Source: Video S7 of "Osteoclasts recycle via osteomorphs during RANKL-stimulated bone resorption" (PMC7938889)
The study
The authors use two-photon microscopy through the tibia of living, anaesthetised mice to follow the behaviour and fate of osteoclasts, the large multinucleated cells that resorb bone, and test how RANKL signalling affects them.

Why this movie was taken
It follows neighbouring osteoclasts in a mouse given soluble RANKL (sRANKL), which stimulates osteoclasts. The mouse is a mixed bone marrow chimera: one donor marrow makes LYSM-expressing myeloid cells red (tdTomato), the other makes CSF1R-expressing cells green (GFP). Osteoclasts formed from both donors carry both colours; overlap looks yellow or orange. The frame label says CSF1R for green, although the published caption says BLIMP1. Single panel, shown first with red and green channels and later with red only; the clock restarts between sequences, and the caption also mentions a sequence with tracked cells. In the paper, time-lapse stacks were taken every 20 to 90 s; the exact interval here is not stated. Clock hh:mm:ss; scale bar 25 µm.

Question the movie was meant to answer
What do osteoclasts, and any cells arising from them, do over time under sRANKL stimulation?

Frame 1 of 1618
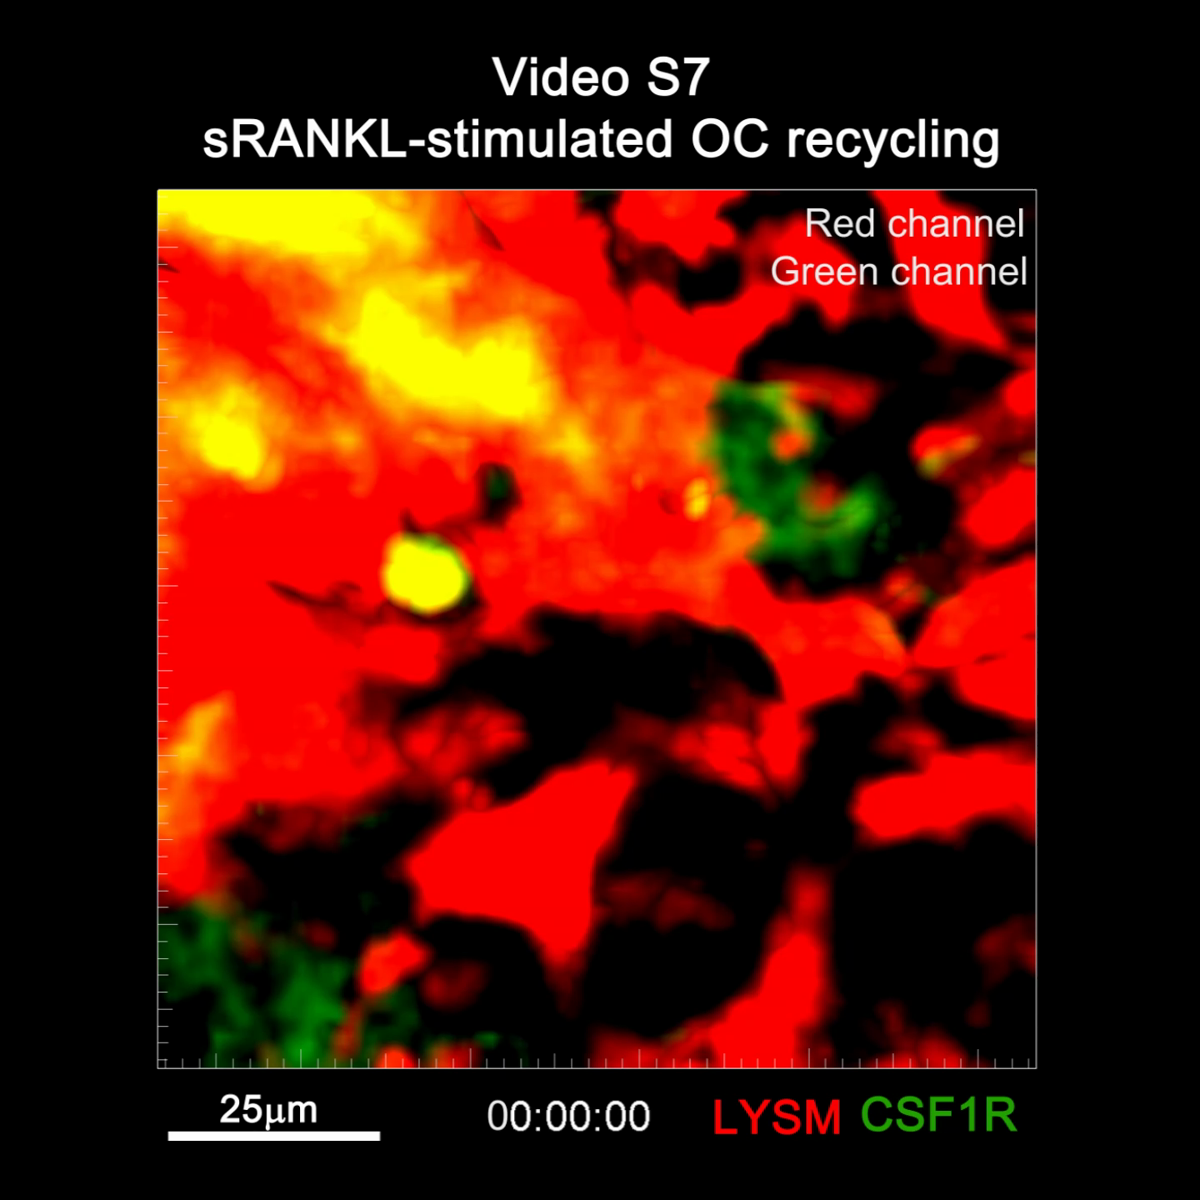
Osteoclasts form when myeloid precursors of the monocyte/macrophage lineage fuse on bone, with CSF1 supporting their survival and RANKL driving differentiation and resorption. In this chimera, fusion between precursors from the two donors mixes LYSM-tdTomato and CSF1R-GFP in one cytoplasm, so a cell carrying both is probably a fused osteoclast, although a macrophage that has engulfed labelled material could look similar. Soluble RANKL pushes the system toward activity, and the experiment asks what the osteoclasts then do: stay as stable syncytia, move, die, or split into daughter cells that might fuse again.

At time zero, a broad, continuous territory tens of micrometres across carries both reporters in uneven proportions, consistent with one or more large osteoclasts in close contact; the tdTomato is saturated, so it hides the borders between cells. A compact, round, strongly double-labelled body about 10 µm wide lies against this territory. It could be a small cell, a rounded osteoclast fragment or an apoptotic body, and one frame cannot say which. Nearby, a mainly CSF1R-GFP cell curves around small tdTomato-bearing bodies, perhaps a macrophage holding debris. Angular and elongated LYSM-only cells lie between unlabelled spaces, and their myeloid identity cannot be refined here. No fission or fusion can be judged yet.

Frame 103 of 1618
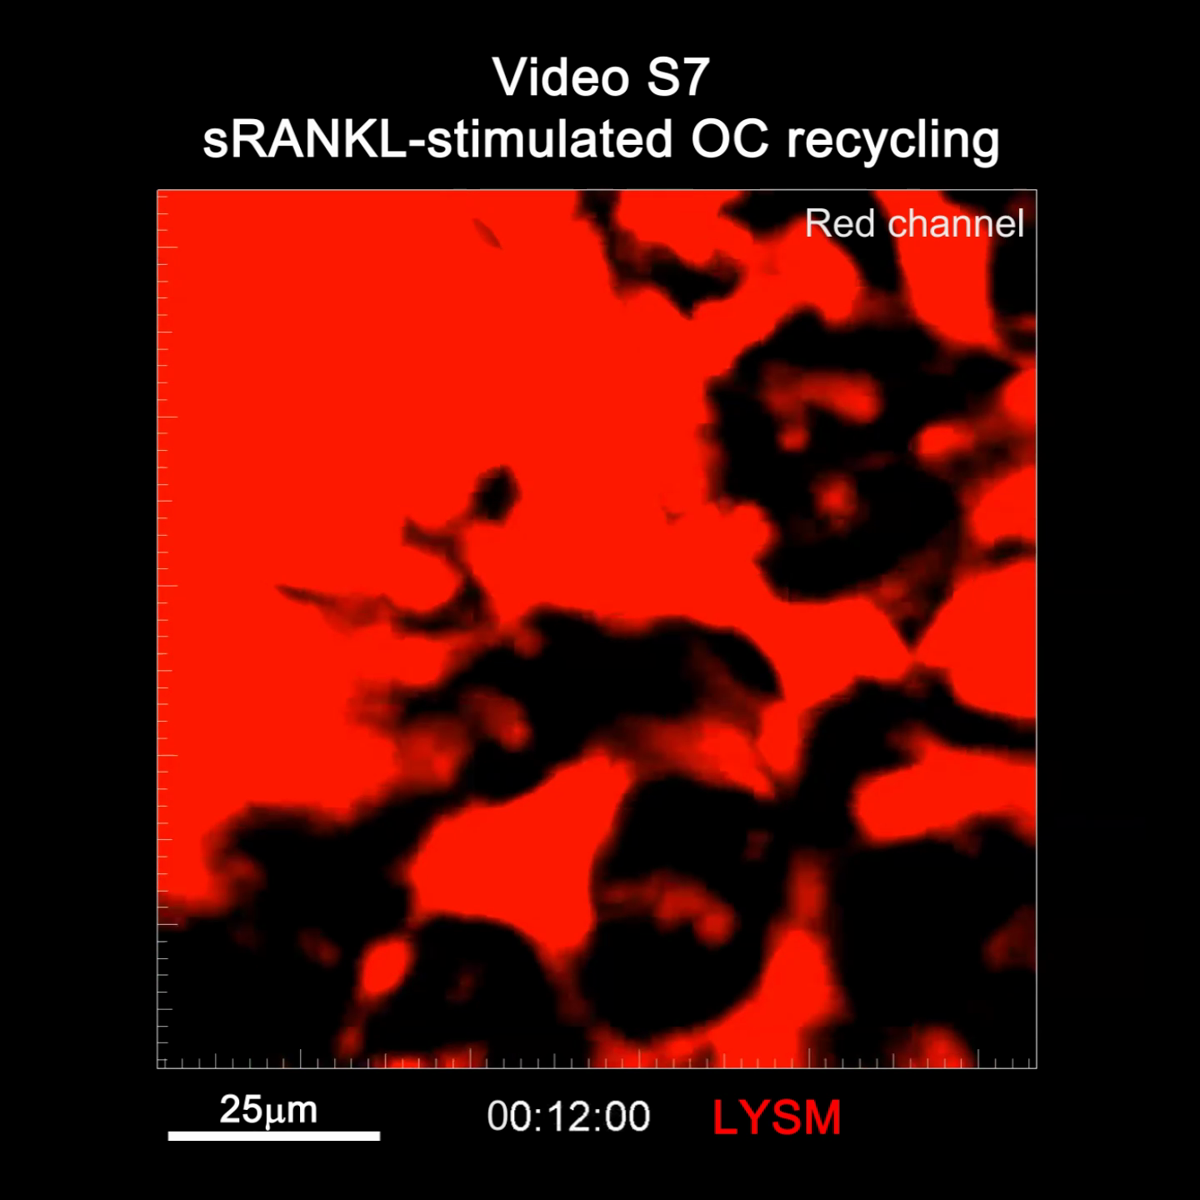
The large osteoclast territory keeps its overall shape between the opening image and the next one, and no piece visibly separates or joins. This says little about stability, because the opening image stays on screen until the clock reads 10:30 and the first new image comes at 12:00, so one step is seen rather than 12 minutes of watched stillness. Resorbing cells elsewhere grip bone through an actin-rich sealing zone, but anchorage cannot be judged here. The CSF1R-GFP display has been switched off, so its disappearance is not a loss of expression, and saturated tdTomato would hide any fusion or cytoplasmic exchange inside the territory.

The visible change is at the margins. In the space beneath the territory, thin, dim LYSM-positive parts are rearranged in the new image: one patch has shrunk while another has spread along a neighbouring cell. These are probably actin-driven protrusions extending and retracting, or thin cell parts moving through the optical plane.

The round double-labelled body stays against the territory, partly outlined by a narrow dark cleft. The small bodies beside the CSF1R-GFP cell also remain.

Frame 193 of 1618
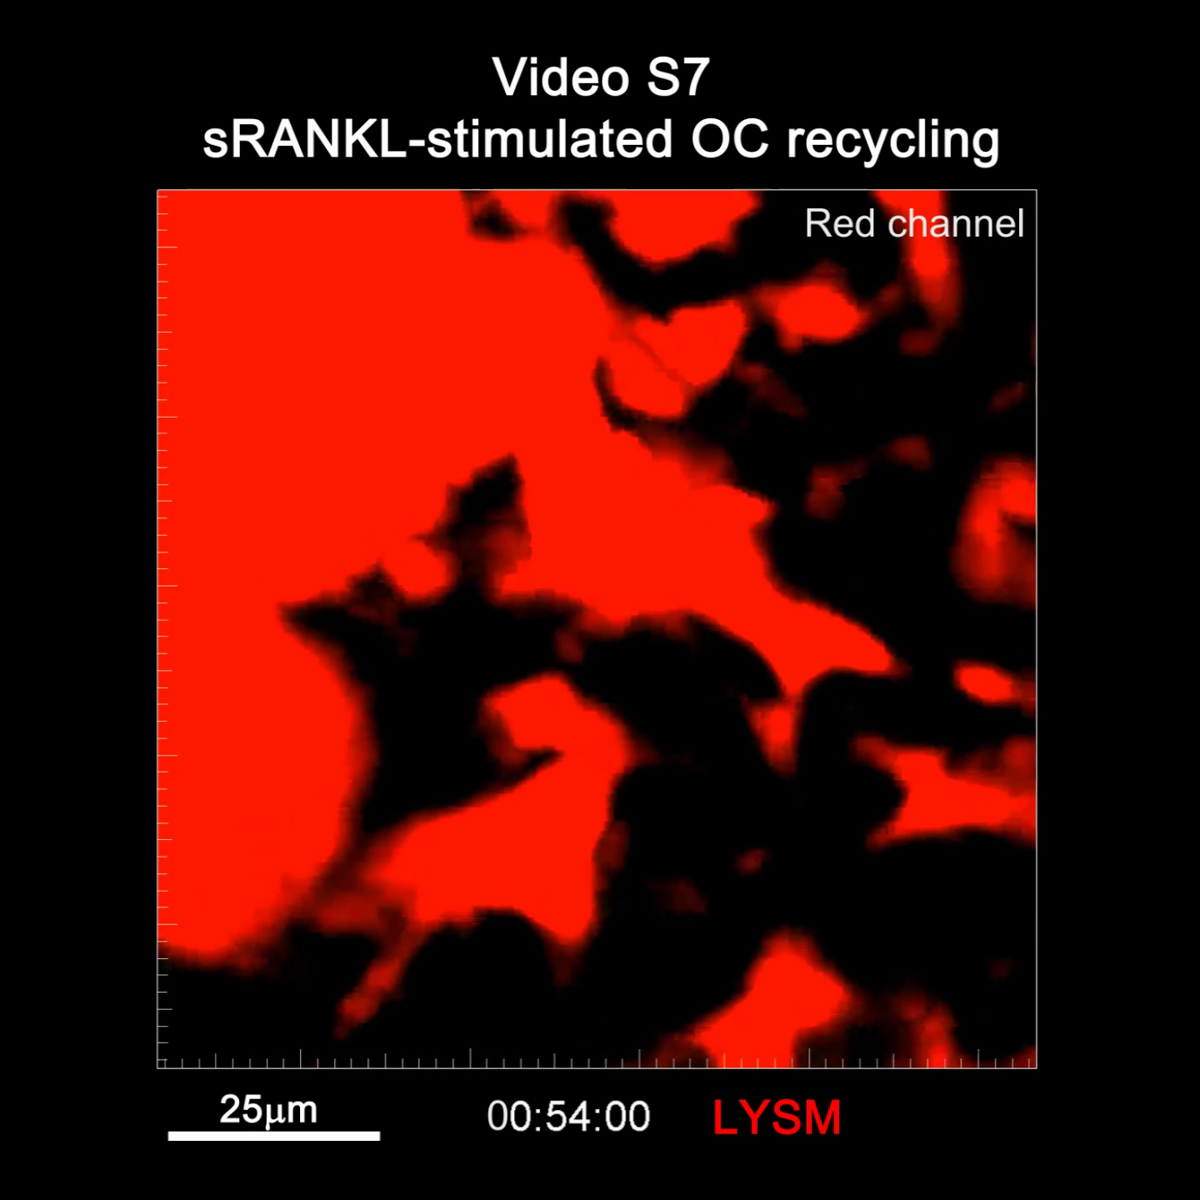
The osteoclast territory is now clearly remodelling. Between 12 and about 40 minutes its lower-middle part withdraws, and the narrow cleft beside the small round body opens into a broad unlabelled space. The left mass then keeps a smooth, concave edge, as expected of a cortex under actomyosin tension, while the round body remains at the apex. The two masses stay joined above, so this is not complete fission.

Farther along, the territory's arm thins to a neck by about 40 minutes and parts from a small LYSM-positive piece at its tip by 43. A thin strand links them again at 45 to 49 minutes, and by 54 the tapered tip is clear of the piece. This could be fission of a syncytium, separation of touching cells, or a bridge leaving the optical plane.

Across the new space, a small body touches the angular LYSM cell at about 25 minutes, and by 33 minutes a knob projects there. The cell may have fused with it, engulfed it or simply extended a protrusion. The cell later spreads back toward the left mass, reaching it with a faint process.

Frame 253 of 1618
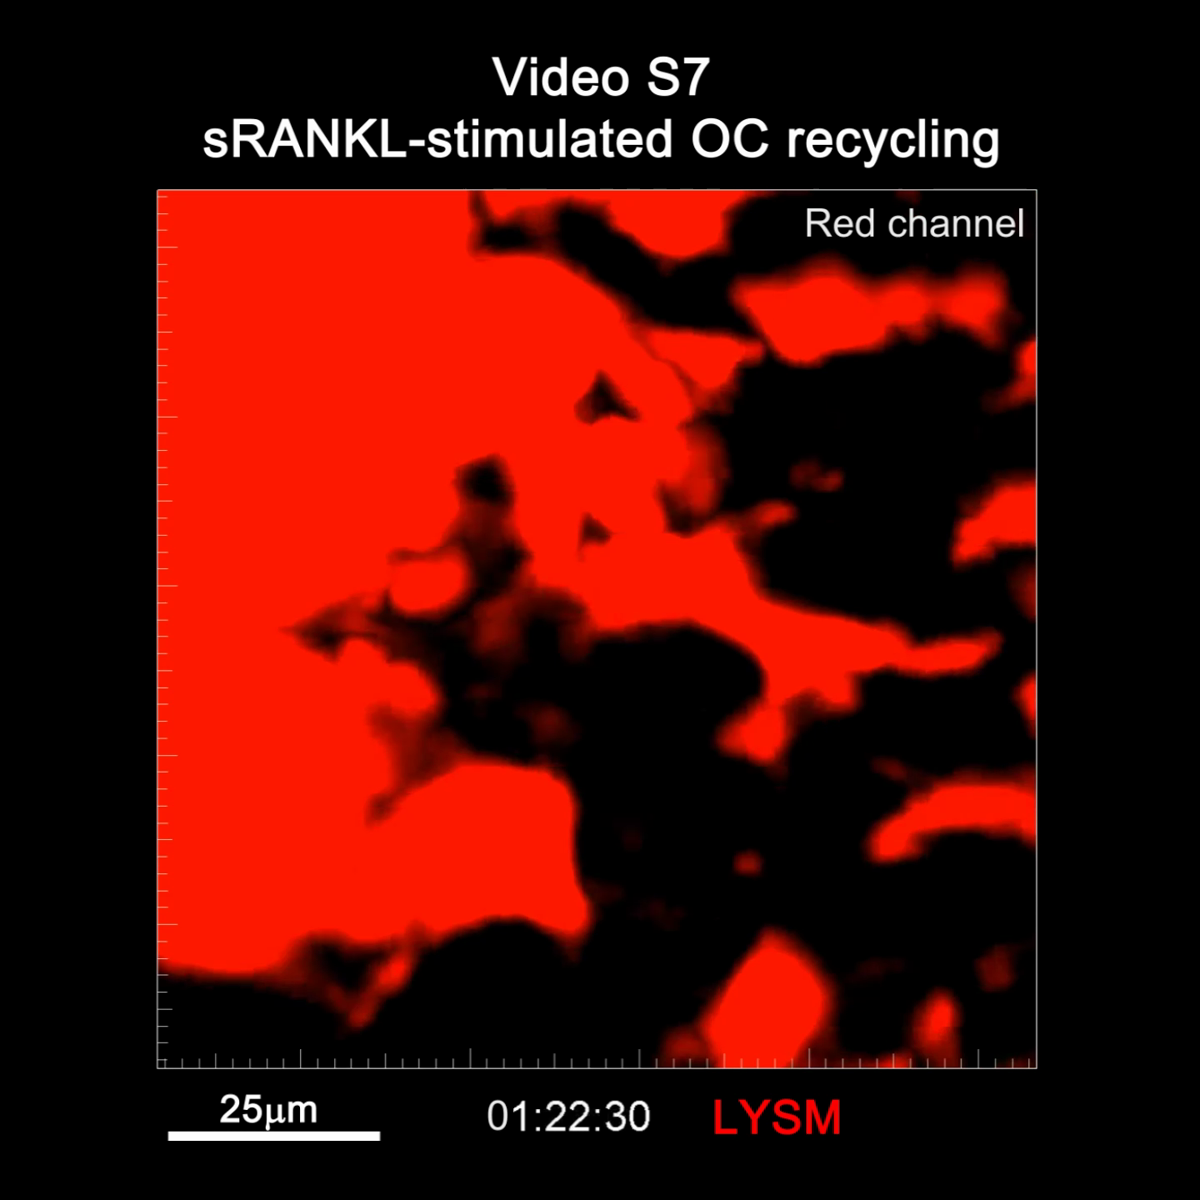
The osteoclast territory is now gaining contacts, reversing part of the earlier withdrawal. The angular LYSM cell pulls in its knob between 54 and 64 minutes, becomes compact and broadens its faint process into a wide junction with the left mass. The junction persists to 82 minutes, and from about 72 minutes the left mass also bulges into the gap above it. This could be fusion into the syncytium, but saturated tdTomato cannot distinguish shared cytoplasm from tightly apposed membranes.

The arm regrows its tip by 60 to 64 minutes as a blunt, bulb-ended process that comes close to the piece parted earlier. No broad rejoining follows, and that piece fades from view. The tip then partly retracts and extends again, as actin-driven protrusions do. A different small piece hangs beneath the arm: it is held by a narrow neck at 67 minutes, nearly separate at 72 and broadly joined at 82, so its link fluctuates. Higher up, the arm swells against neighbouring bodies, reducing their cleft to an enclosed gap.

The round body persists at the apex, which weakens the case for a rapidly cleared apoptotic fragment.

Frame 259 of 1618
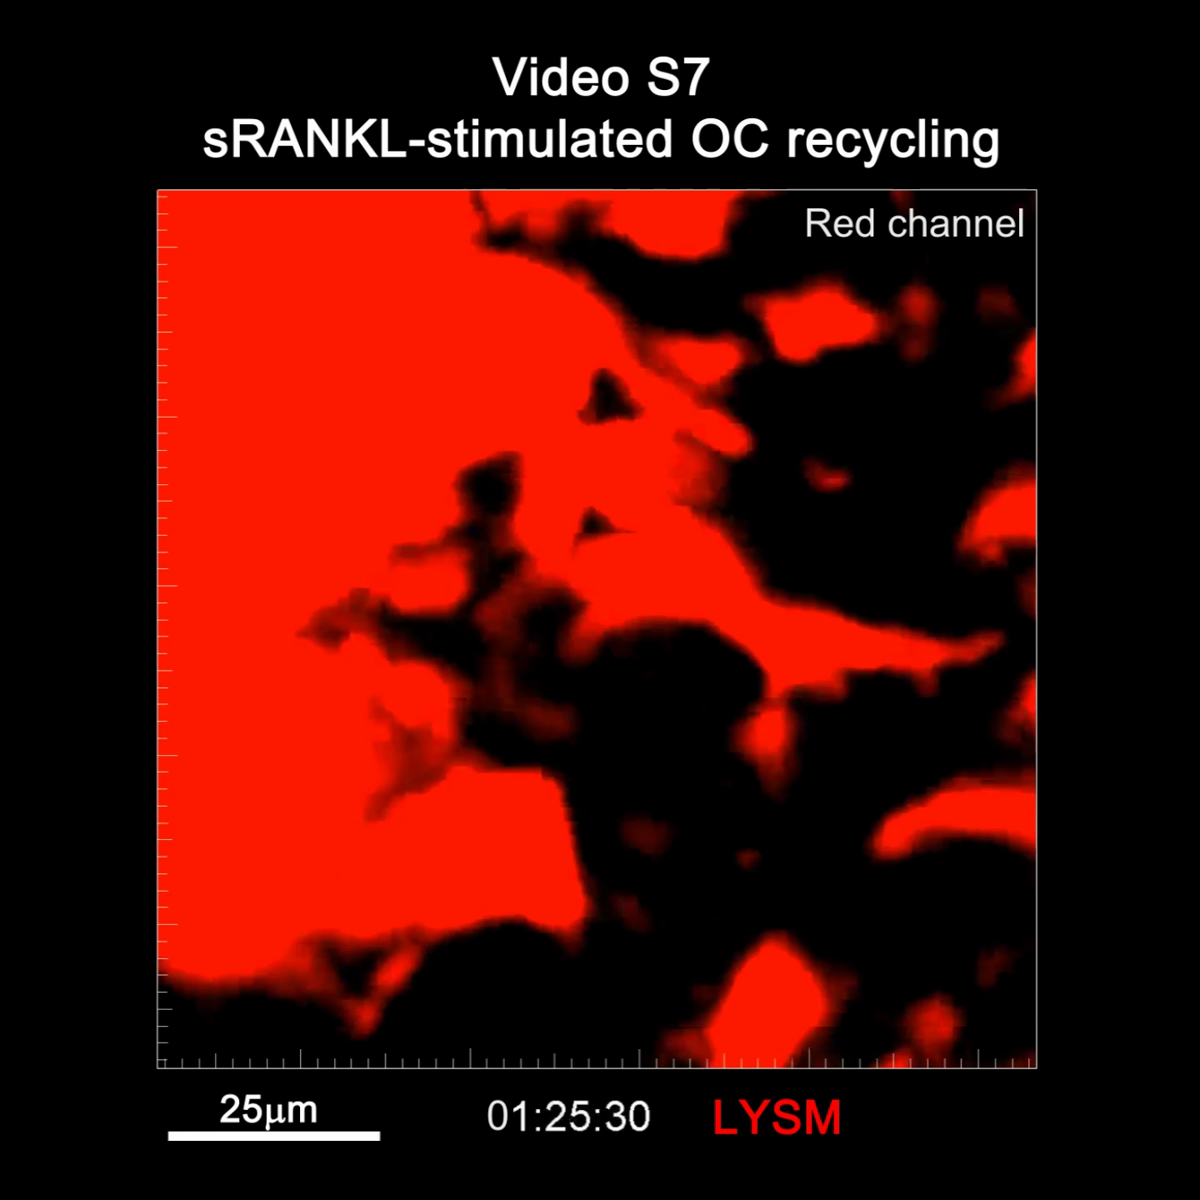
The osteoclast territory keeps its main connections while its free margins change. The territory pushes a blunt, finger-like process into the unlabelled space, while a small spur lower on the arm disappears. The arm's tip narrows, and the small piece beneath it is again held by a thin neck. Its broad attachment at 82 minutes was therefore not a settled fusion; the link looks like a fluctuating bridge, probably shaped by actin-driven extension and contraction.

Across the space, a lobed LYSM-positive chain becomes a compact body with two dim, separate remnants. This could be a cell retracting or fragmenting, or thin parts leaving the optical plane, so I would not call it fission. The changes appear together because the image from 82 minutes is still on screen at 84, so they need not have been sudden. They are no larger than an ordinary step between images, and the field does not move sideways.

The broad junction between the lower cell and the left mass persists, still without showing whether cytoplasm is shared.

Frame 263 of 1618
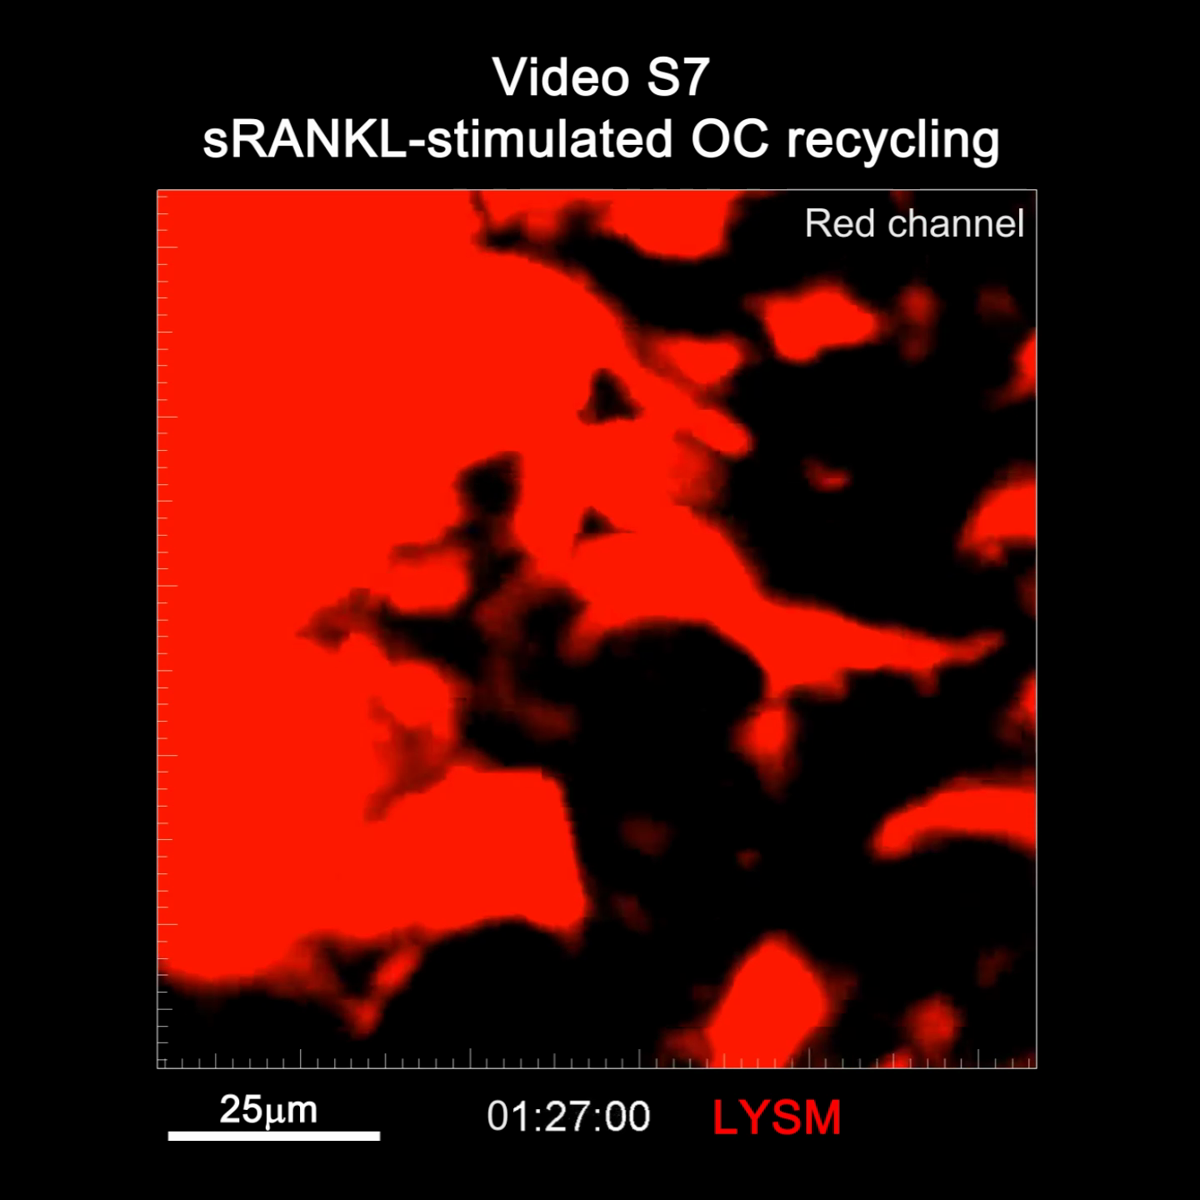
The osteoclast territory and its neighbours show no visible change over these 90 seconds of clock time. The finger-like process, the tapered arm, the thin neck to the small piece and the junction with the lower cell all keep the same outline. Even the dim, ragged LYSM-positive margins and the isolated remnants match, although living protrusions and detector noise would normally alter them a little. The same acquired image is therefore being held while the clock advances, so this is not evidence that the cells paused or that the thin neck is stable. Whether the small piece or the remnants are separate cells remains open.

